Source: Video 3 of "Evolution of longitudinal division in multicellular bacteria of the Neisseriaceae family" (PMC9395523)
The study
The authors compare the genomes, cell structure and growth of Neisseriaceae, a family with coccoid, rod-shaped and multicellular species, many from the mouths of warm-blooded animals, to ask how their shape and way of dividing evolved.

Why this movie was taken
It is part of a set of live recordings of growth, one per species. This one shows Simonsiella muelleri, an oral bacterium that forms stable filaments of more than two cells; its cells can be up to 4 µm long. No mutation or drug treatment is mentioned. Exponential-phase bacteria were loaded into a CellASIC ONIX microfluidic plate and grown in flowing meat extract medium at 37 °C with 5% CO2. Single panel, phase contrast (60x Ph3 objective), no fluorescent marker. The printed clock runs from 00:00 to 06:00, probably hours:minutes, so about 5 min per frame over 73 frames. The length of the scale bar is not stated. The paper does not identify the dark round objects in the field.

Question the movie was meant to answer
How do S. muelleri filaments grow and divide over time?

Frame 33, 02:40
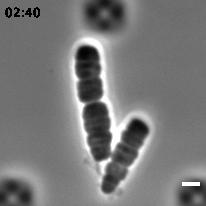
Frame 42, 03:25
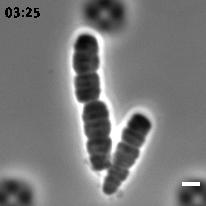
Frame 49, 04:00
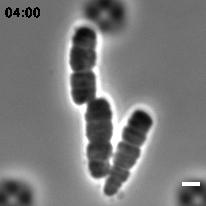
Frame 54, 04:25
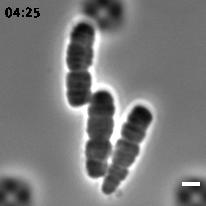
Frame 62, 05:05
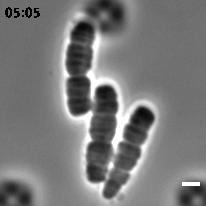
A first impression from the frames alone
Transverse bands appear, fade for about an hour, then return in the same block. The block shows clear cross-bands from about 02:40 to 03:25. It turns smooth and paler at about 03:45-04:25, then shows several strong parallel bands again from about 05:15. An earlier, weaker cycle may exist: bands at 00:35-01:20 give way to mottled contrast around 01:30-02:20. A finished septum should not vanish, so at least some bands are probably not permanent cross-walls. At about 04:25 the post-side filament is clearly banded while this block is nearly smooth, so a uniform focus change is a poor explanation. Local tilt, rolling of a flattened filament about its long axis, or nucleoid and cytoplasm rearrangement during the cell cycle could produce the cycle. This weakens the notes' reading of band number as septum number.

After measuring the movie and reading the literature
Fading stripes fit a round of cell division
In one block of this chain-forming mouth bacterium, the stripes fade for about an hour and come back closer together relative to the block, as two cells' worth of stripes becomes four, which fits a round of cell division although no label proves it.

What cannot be tested comes first: this movie has no membrane or DNA label and no z-stack. That the stripes are cell boundaries, and that their overlap causes the fade, are inferences.

Simonsiella muelleri filaments are stacks of thin cells, seen in phase contrast as dark bands with bright lines between. The first reader saw a block lose its stripes and regain them, and argued that some stripes are not permanent walls.

The loss and return are real. Contrast falls from about 6 grey levels at 03:05-03:15 to about 3 at 04:10-04:30, then reaches 9 at 06:00. The block's edges and the posts stay equally sharp. A deep fade occurs in only one of five blocks. Three others dip more weakly, all at frames 48-54, including one in the post-side filament that the reader used as an unaffected control.

The second set of stripes is not the first set. Scaled between two lasting bright lines, the block has one interior line before the fade and three after. It doubled in length while line spacing stayed near 8 pixels, and notches developed in the outline near the new lines. Of five blocks, two went from one to three lines and kept them, one did so and then showed only two, one went from one to two, and one gained none. An earlier round in the same filament also blurred and then showed more lines.

A round of growth and division explains this best, at about 75%. As each cell thickens and a new boundary splits it, the old and new patterns are briefly about equal and the stripes nearly cancel. The paper's electron micrograph shows mature and nascent septa side by side in this species.

Several measurements go against a tidy version. The old interior line is not detected for about half an hour (frames 57-63) and is lost at the sides earlier. The correlation I first took as phase reversal is no better than random shifts. The common dip could come from in-step division or from a small shared optical change or roll. One block doubled with little fade. No other movie showed a whole-block fade; the N. elongata movie shows only single rods.

The source paper is the nearest known work. It reports longitudinal septation and apparent synchrony, shown by labelled septa in Fig. 4a and Supplementary Fig. 7. Its stills from this movie stop at 200 min, before the fade. What is left as new is a live time course of stripe loss and doubling, one strong case in one movie. For the reader's wider point, stripe counts during the crossover would miscount cells; before and after, they remain a reasonable but unlabelled guide.

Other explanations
1. Rolling or tilting, or a small shared focus shift, as the main cause of the fade (about 15%). For: near-simultaneous dips in four of five blocks, side strips lose the old line first and are uneven, a neighbouring break at frames 46-52. Against: edge and post sharpness steady, notches persist, and the returning set has more lines. Neither can create new lines at former dark centres by simple recovery.
2. Nucleoid segregation without septa as the sole cause (about 9%); it probably accompanies division. For: nucleoids look light in phase contrast (PMC11205073). Against: notches form at the new lines. Untested without a DNA label.
3. Cross-walls that dissolve (about 1%). The gap in detecting the old line does not exclude it, but the line returns at the same scaled position.

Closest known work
Nearest: PMC9395523 (opened, source). Same species, same movie, longitudinal septation and apparent synchrony from fixed FDAA images. Left as new: only the live time course of stripe loss and doubling.
PMC7873302 (opened): synchronous division in cable bacteria, from fixed filaments by nanoSIMS; another organism.
PMC11205073 (opened): light nucleoid in phase contrast grows and divides with E. coli; single cells, no septal stripes.
PMC10102025 (opened): paired DNA bands in dolphin oral bacteria, read as longitudinal division; static, different taxon.

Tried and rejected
Return of the same bands: rejected by line counts and positions. Gross focus loss or drift: not supported. Phase reversal as a statistic: failed its shift null. Local synchrony: contradicted by the common dip. Side-first emergence of new lines, as the paper's model predicts: not resolved. First kymograph mis-set frames 16-18, replaced by a check. Slow right filament: peak counts unstable, not used.

